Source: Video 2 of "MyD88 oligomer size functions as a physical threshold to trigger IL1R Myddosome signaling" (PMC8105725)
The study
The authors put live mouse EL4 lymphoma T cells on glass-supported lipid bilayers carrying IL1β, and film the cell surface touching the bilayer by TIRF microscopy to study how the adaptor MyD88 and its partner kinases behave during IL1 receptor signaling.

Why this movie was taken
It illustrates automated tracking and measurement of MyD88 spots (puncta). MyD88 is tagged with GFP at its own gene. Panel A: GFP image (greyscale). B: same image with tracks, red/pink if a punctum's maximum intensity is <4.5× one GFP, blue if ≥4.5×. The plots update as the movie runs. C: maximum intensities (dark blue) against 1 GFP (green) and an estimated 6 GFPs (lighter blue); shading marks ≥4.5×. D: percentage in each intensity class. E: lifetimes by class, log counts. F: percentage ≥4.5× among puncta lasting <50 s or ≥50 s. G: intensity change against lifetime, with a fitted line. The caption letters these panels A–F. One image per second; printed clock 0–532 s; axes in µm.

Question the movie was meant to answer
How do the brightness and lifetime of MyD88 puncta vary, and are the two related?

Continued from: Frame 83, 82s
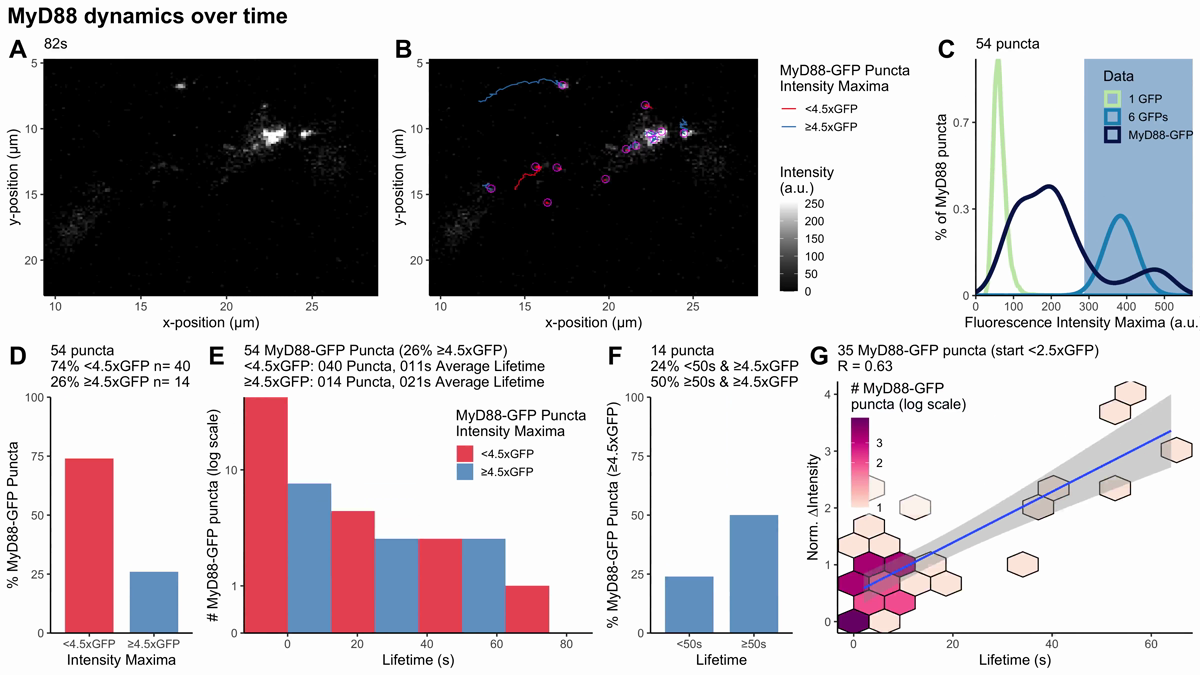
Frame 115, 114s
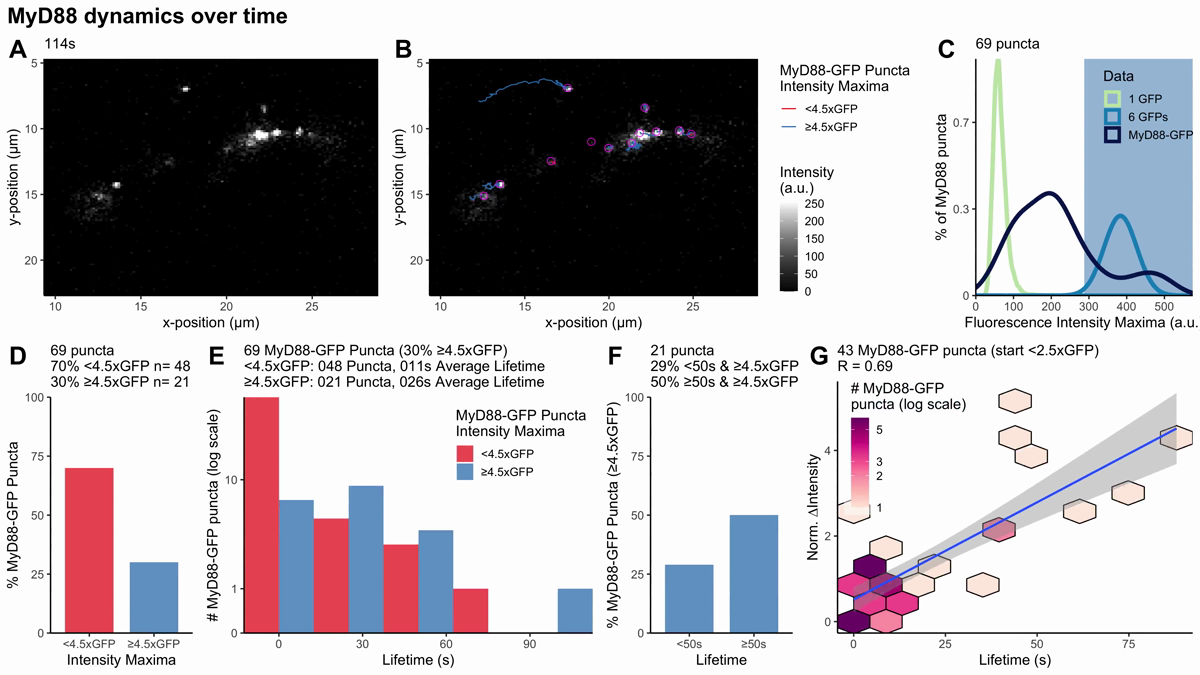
MyD88 assemblies that reach Myddosome size are now clearly outlasting most small ones, as expected if size stabilizes them. The large class grows from 14 to 21 and its average lifetime, after dipping to 20 s, climbs to 26 s. Small oligomers stay at 11 s as new, brief ones keep joining. At least one crosses the threshold by 87 s.

The new contact beyond the middle cell is now building large assemblies. Its first punctum, born dim at 69 s, brightens several-fold by about 92 s and is probably one of the dim-start puncta that gain about 4.3 and 5.1 by about 44 s of age; a second is tracked there from 102 s. Substantial growth can therefore happen within half a minute on freshly engaged membrane. The third cell's travelling assembly remains bright and nearly stationary at about 88 s, with a gain near 4.3.

The middle cell's near-threshold travelling assembly disappears between 93 and 98 s, after about 75 s; disassembly or internalization could explain this. Large puncta still make up only half of the ≥50 s class, so size is not the only route to persistence. The cluster opens into separate puncta along one edge, so its earlier merging was at least partly crowding rather than lasting fusion.

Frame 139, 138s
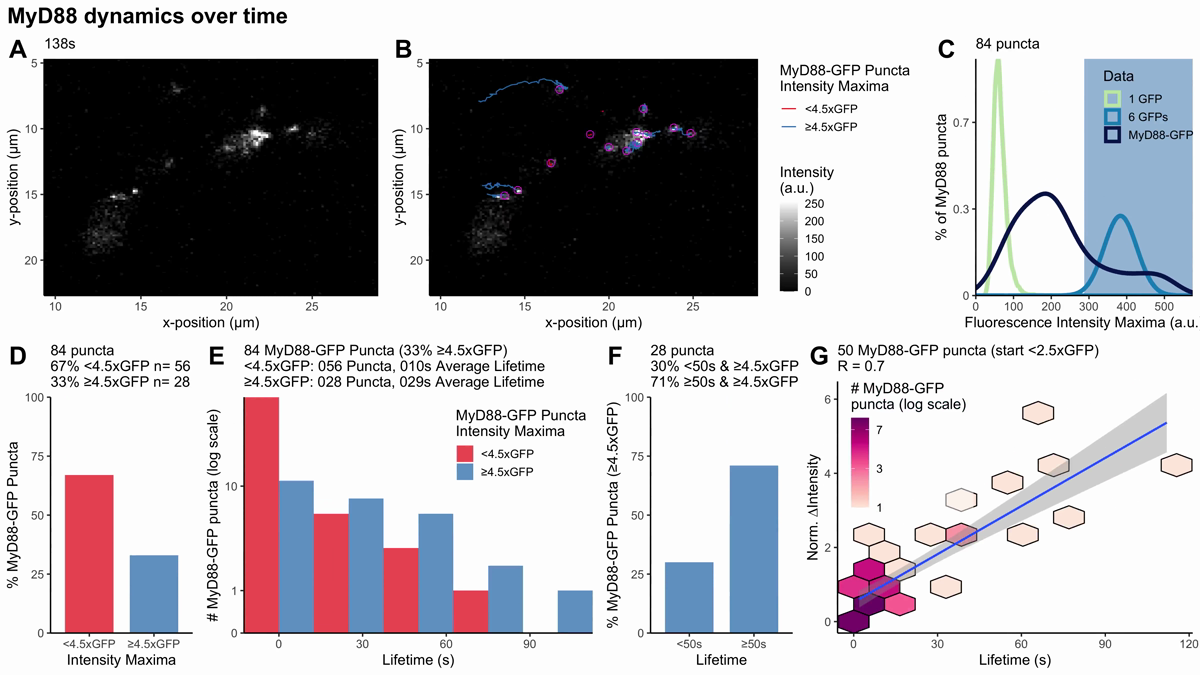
MyD88 assemblies that grew to Myddosome size are now surviving into the long-lived class, strengthening the link between size and persistence. Large puncta rise from 50 to 71% of those lasting ≥50 s, probably from two of four to five of seven. Three dim-start assemblies about 44 s old at 114 s seem to account for this: they are now about 55–72 s old, with gains near 3.7–5.6. One is probably the first punctum of the contact beyond the middle cell. The large class averages 29 s against 10 s for small oligomers.

Recruitment does not continue indefinitely. The third cell's travelling assembly reaches about 115 s with no further net gain, then dims to about half its signal while still tracked, through membrane lifting, as before, or MyD88 loss.

In the contact beyond the middle cell, the two bright assemblies move about 1 µm toward the clustered cell while the diffuse MyD88 first draws in around them and then spreads the opposite way, suggesting local transport rather than simple whole-cell drift.

Only seven of fifteen new tracks begin dim, so some of the seven added large puncta may be already-assembled complexes resolved from the cluster. R briefly reaches 0.76, then returns to 0.70.

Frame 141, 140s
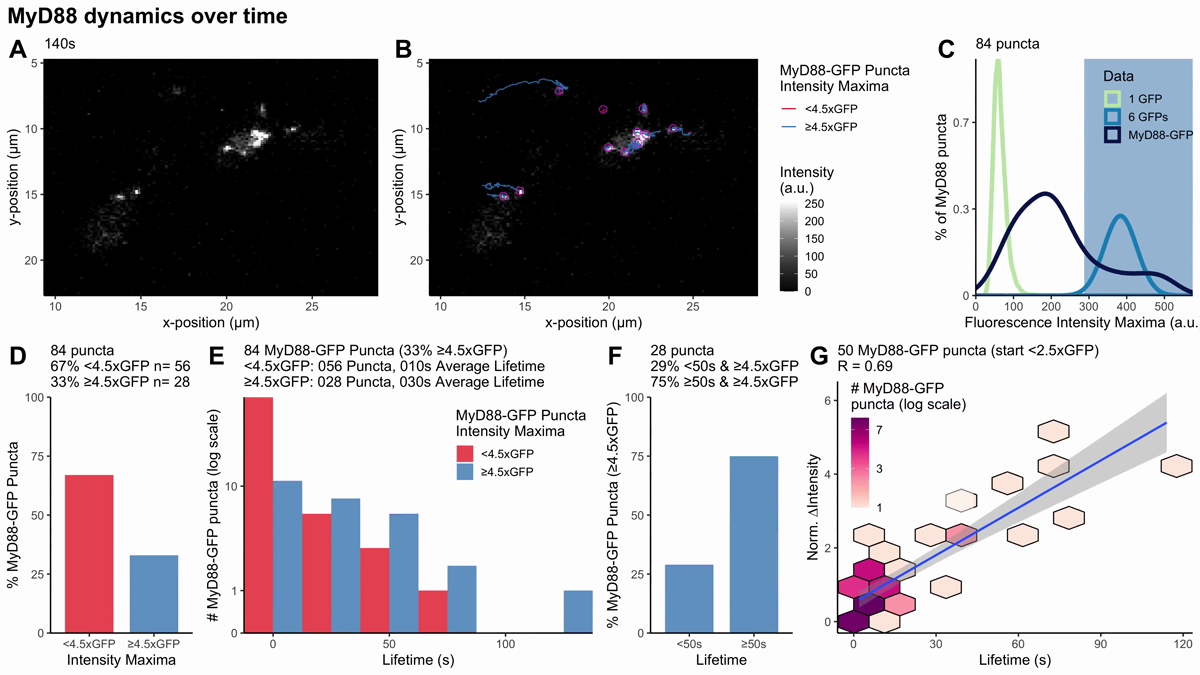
Another Myddosome-sized MyD88 assembly has passed 50 s, further strengthening the link between size and persistence. Large puncta rise from 71 to 75% of the long-lived class, which fits a change from five of seven to six of eight, and their average lifetime edges to 30 s while small oligomers stay at 10 s. Panel G gains no corresponding dim-start punctum, so this assembly was probably already above 2.5× GFP when first tracked. It may have been a partly or fully built complex, and its survival shows that large assemblies last but not how this one grew.

Meanwhile, two dim subthreshold sites lose their tracking markers, one in the faint remnant of the middle cell's contact and one between it and the cluster, probably through dissociation or fading below detection. The third cell's assembly is still tracked at about 117 s but remains dim. The total stays at 84, so no new assembly is scored. R slips to 0.69; the apparent fall in the highest gain reflects rebinning, not MyD88 loss.

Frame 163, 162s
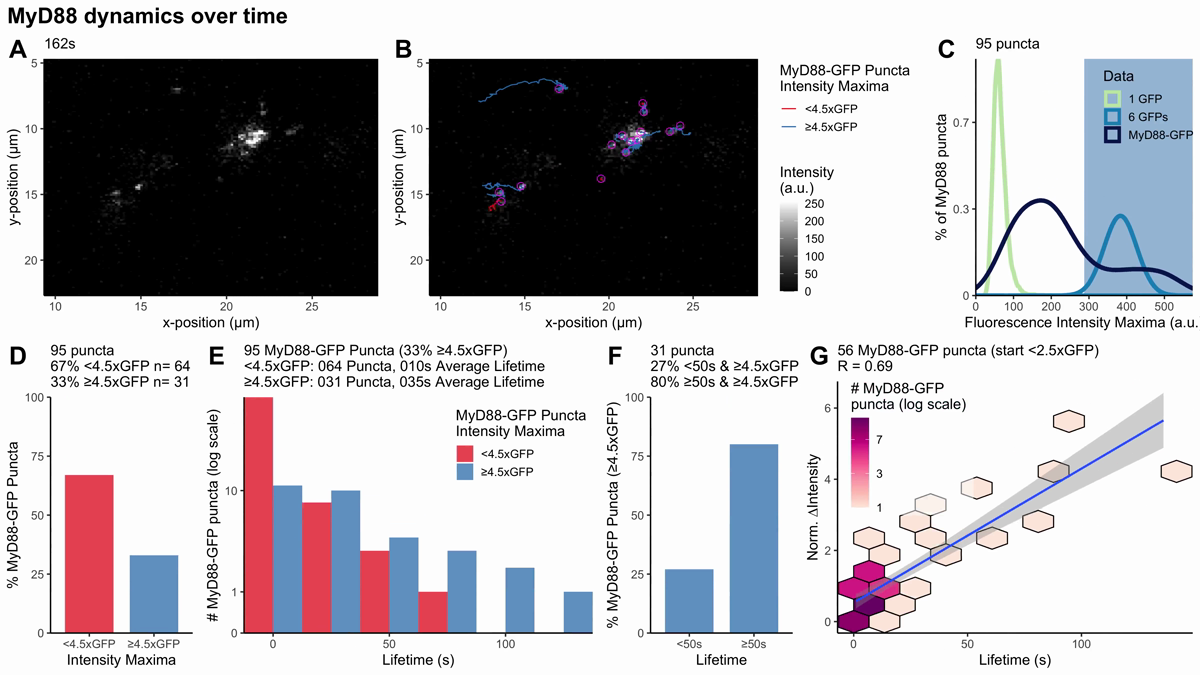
Large MyD88 assemblies keep persisting while the cells keep seeding small ones that usually do not, strengthening the case for stabilization at Myddosome size. Large puncta probably rise from six of eight to eight of ten in the ≥50 s class, with no small ones added. Their average lifetime climbs from 30 to 35 s; the small class stays at 10 s despite eight additions.

Growth and persistence separate over time. The third cell's assembly is now about 140 s old with its gain still near 4.2, though it looks dim, so it survives without recording a higher maximum. Another, probably the first punctum of the contact beyond the middle cell, reaches 95 s with a gain near 5.6.

All three added large puncta appear without a matching dim start, suggesting assemblies resolved from the cluster or built faster than one image. The contact beyond the middle cell gains small sites, and its diffuse MyD88 draws back to its bright assemblies, so their earlier movement need not have been independent of the cell. The middle cell's own diffuse MyD88 also spreads again from about 150 s, toward those assemblies, so its membrane is probably re-engaging. R ends unchanged at 0.69.

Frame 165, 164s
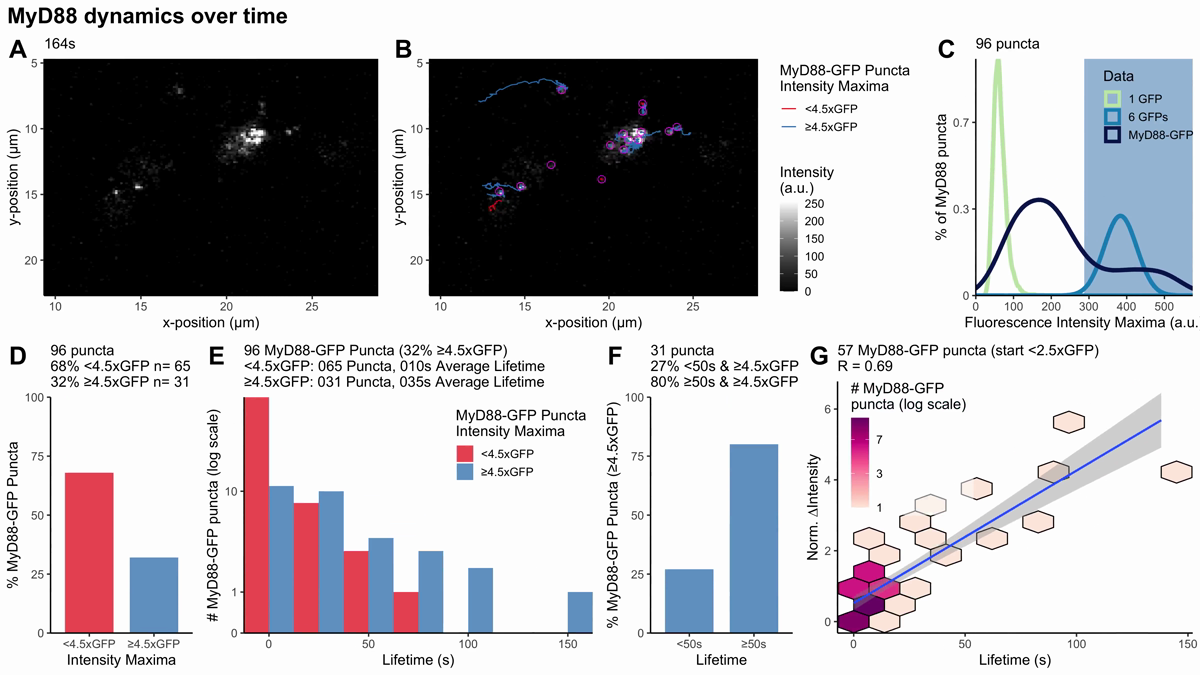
The cells add one new small MyD88 oligomer while their large assemblies persist, so the overall picture hardly changes in two seconds. At 164 s a dim-start site is tracked at the edge of the middle cell's re-spreading diffuse MyD88, probably a few molecules recruited to IL1β-bound receptors. It brings the small class to 65. In the contact beyond the middle cell, one small site loses its marker, through dissociation or fading below detection, while the two brighter assemblies remain tracked.

No further punctum reaches Myddosome size: the large class stays at 31, and large puncta still make up 80% of those lasting ≥50 s. The third cell's assembly, now about 145 s old, and the one near 97 s age without visible net gain, again showing persistence after growth has stopped. The lifetime histogram's new gap comes from rebinning, not loss of assemblies; R remains 0.69.

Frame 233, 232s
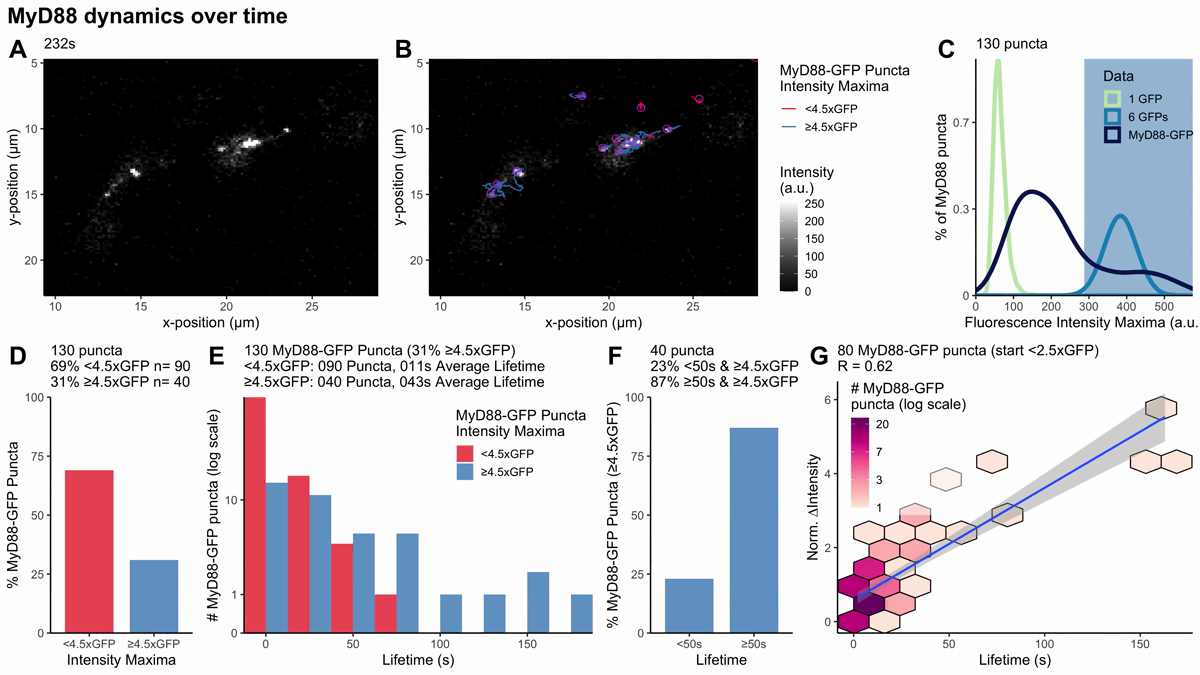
MyD88 assemblies that reach Myddosome size continue to outlast the small oligomers around them. Large puncta probably rise from eight of ten to 13 of 15 in the ≥50 s class, with the same two small exceptions. Their average lifetime climbs from 35 to 43 s, against 11 s for the small class. The punctum with the highest gain ages from about 97 to 163 s almost without further growth. It is probably the one born at 69 s beyond the middle cell, whose signal near 230 s is about what it was near 100 s, despite a dip between, so holding MyD88 does not seem to require net recruitment.

The middle cell's diffuse MyD88 joins that contact by about 190 s, making one band with several bright assemblies. On the far side of the cluster, another diffuse contact appears from about 210 s and at first carries only brief small puncta, part of a seeding burst after 209 s. Persistence still ends: the third cell's travelling assembly loses its track by 175 s, through disassembly, internalization or membrane lifting. A large-class punctum tracked nearby from 198 s could be its re-detection or a new assembly.

Most seeds still fail to mature. Of 34 added tracks, 25 are net additions to the small class. They lower R to 0.62 and shift the commonest maximum toward two to three GFPs, without weakening large-assembly survival.

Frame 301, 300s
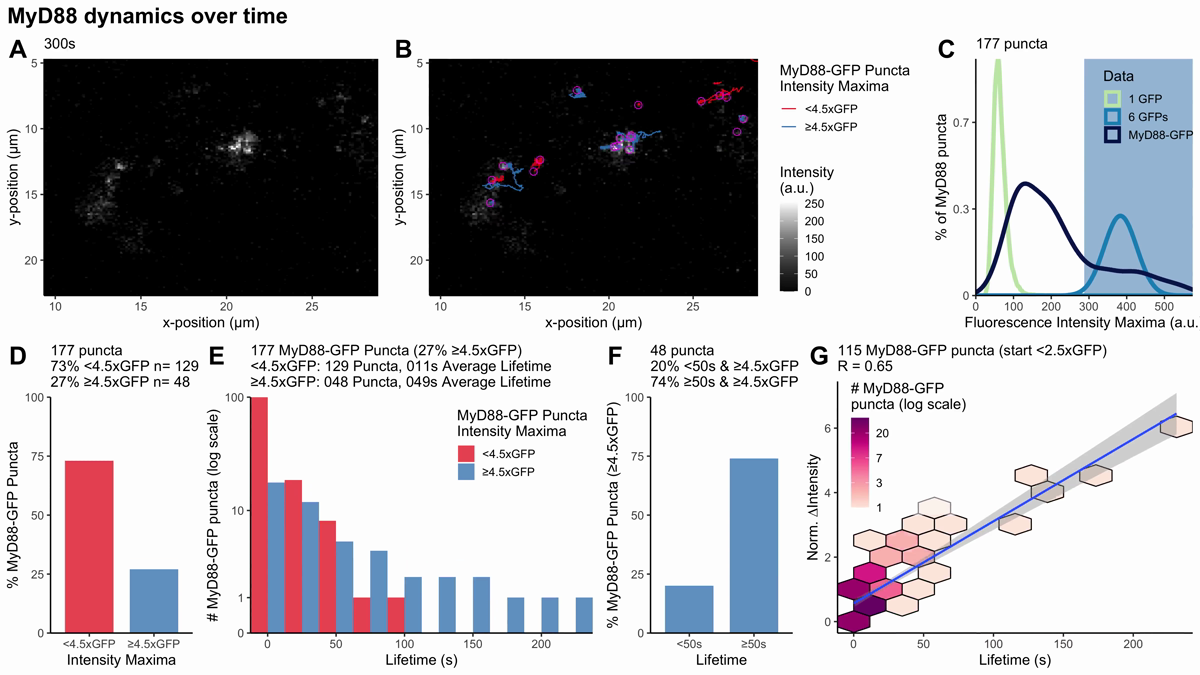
The link between Myddosome size and persistence holds but loosens, because more small MyD88 oligomers now last. In the ≥50 s class, small exceptions probably rise from two of 15 to six of 23, while large puncta rise from 13 to 17, so their share falls from 87 to 74%. Large assemblies still average 49 s against 11 s. Sub-threshold oligomers may sometimes be stabilized by receptor clusters or partner kinases, which are not labelled here.

Seeding roughly doubles after about 255 s, and most of the 47 new tracks stay small. Some arise in the contact on the far side of the densest cluster, where diffuse MyD88 has been present since about 210 s; one track there covers 2–3 µm below threshold.

The highest-gain assembly reaches about 231 s with a gain near 6. Gain records a maximum, and the assembly that probably carries it, the one born at 69 s, dims to about half its 232 s signal by 300 s, so persistence does not mean fixed MyD88 content. Other bright assemblies in the same contact also fade, and the dense cluster dims and breaks into separate puncta, through MyD88 loss, rearrangement or membrane lifting.

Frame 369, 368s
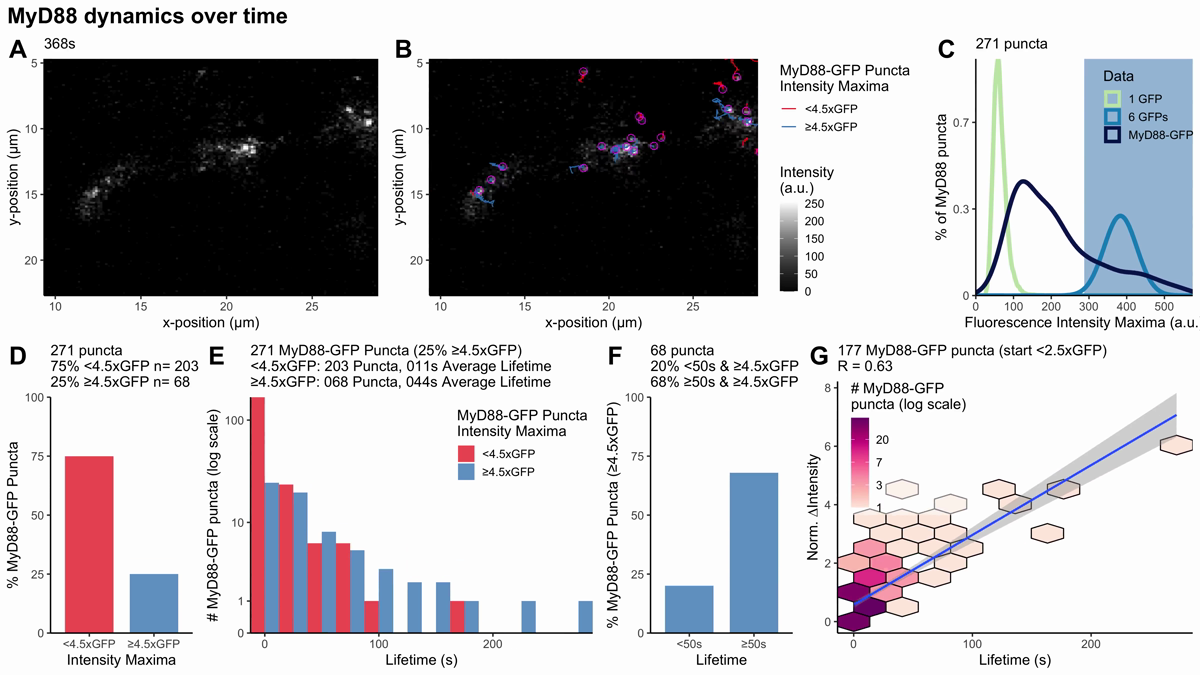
The cells are seeding MyD88 oligomers about twice as fast as over the previous interval: 94 new tracks in 68 s, against 47. Part of this comes from the contact beyond the densest cluster, where faint MyD88 has concentrated into bright puncta, some crossing threshold. This supports a new or spreading contact, probably with fresh IL1β-bound receptors nucleating MyD88. Diffuse MyD88 also now bridges the middle and clustered cells.

The class gap persists: large assemblies rise from 48 to 68 and average 44 s, small ones 11 s. The fall from 49 s probably reflects young large puncta joining, not faster disassembly. In the ≥50 s class, small exceptions rise from about six to nine or ten, lowering the large share to 68%. One reaches about 165 s with a gain near 3, so a near-complete oligomer can be very stable.

The highest-gain assembly appears to stop ageing near 260–270 s, so its track has probably ended, through disassembly, internalization or tracking loss. R dips to 0.63.

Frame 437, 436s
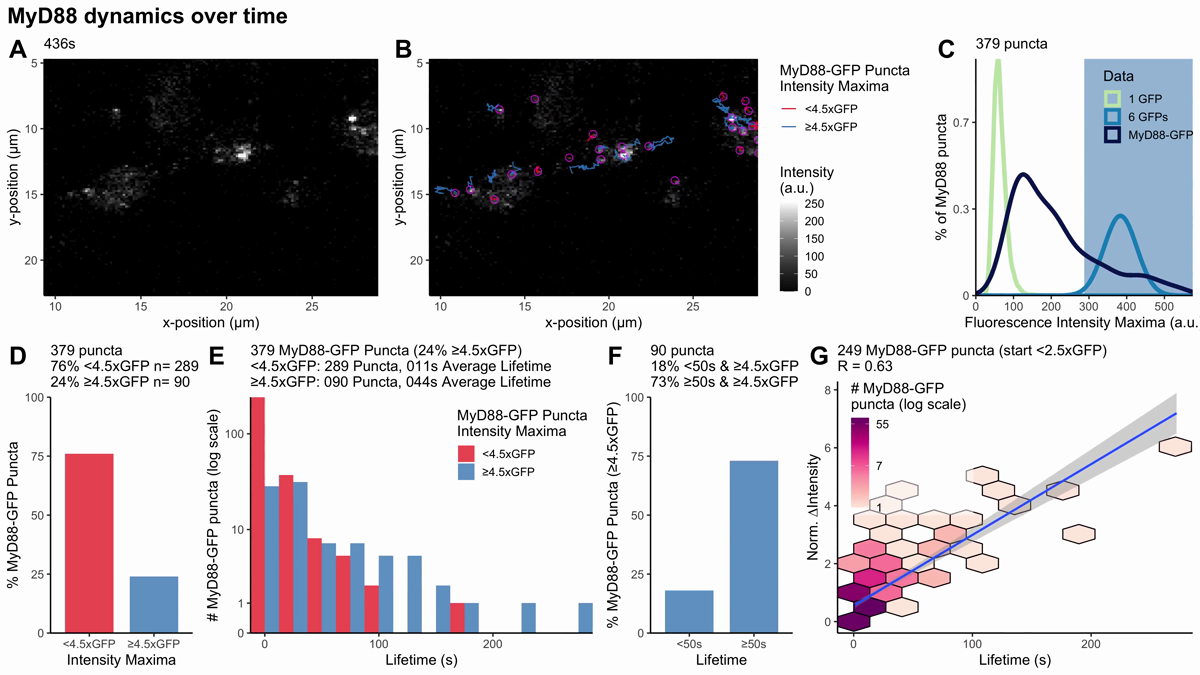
The cells are spreading Myddosome assembly to new membrane sites without changing how size relates to survival. From about 387 s MyD88 puncta form off the main row of contacts in a faint diffuse patch that drifts toward the cluster, and by 413 s one of its tracks is marked as large. From 417 s another large-class assembly is tracked in a separate patch on the other side of the row; that patch fades by about 435 s while the assembly stays, as the third cell's did. From about 410 s the contact that joined the middle cell's fills and brightens, and a broad dim patch spreads above the row with only brief small puncta. New or spreading contacts meeting fresh IL1β probably explain these, and seeding edges up to 108 tracks, against 94 before.

Of these, 86 are net additions to the small class, and the commonest maximum remains near two GFPs, so most seeds stall. Average lifetimes stay at 44 versus 11 s. In the ≥50 s class, large puncta probably rise from about 20 to 30, but small exceptions by only one or two, lifting the large share to 73% and reversing the earlier loosening. The long-lived near-complete oligomer seems to stop ageing near 190 s, through disassembly, internalization or tracking loss. R stays near 0.63.

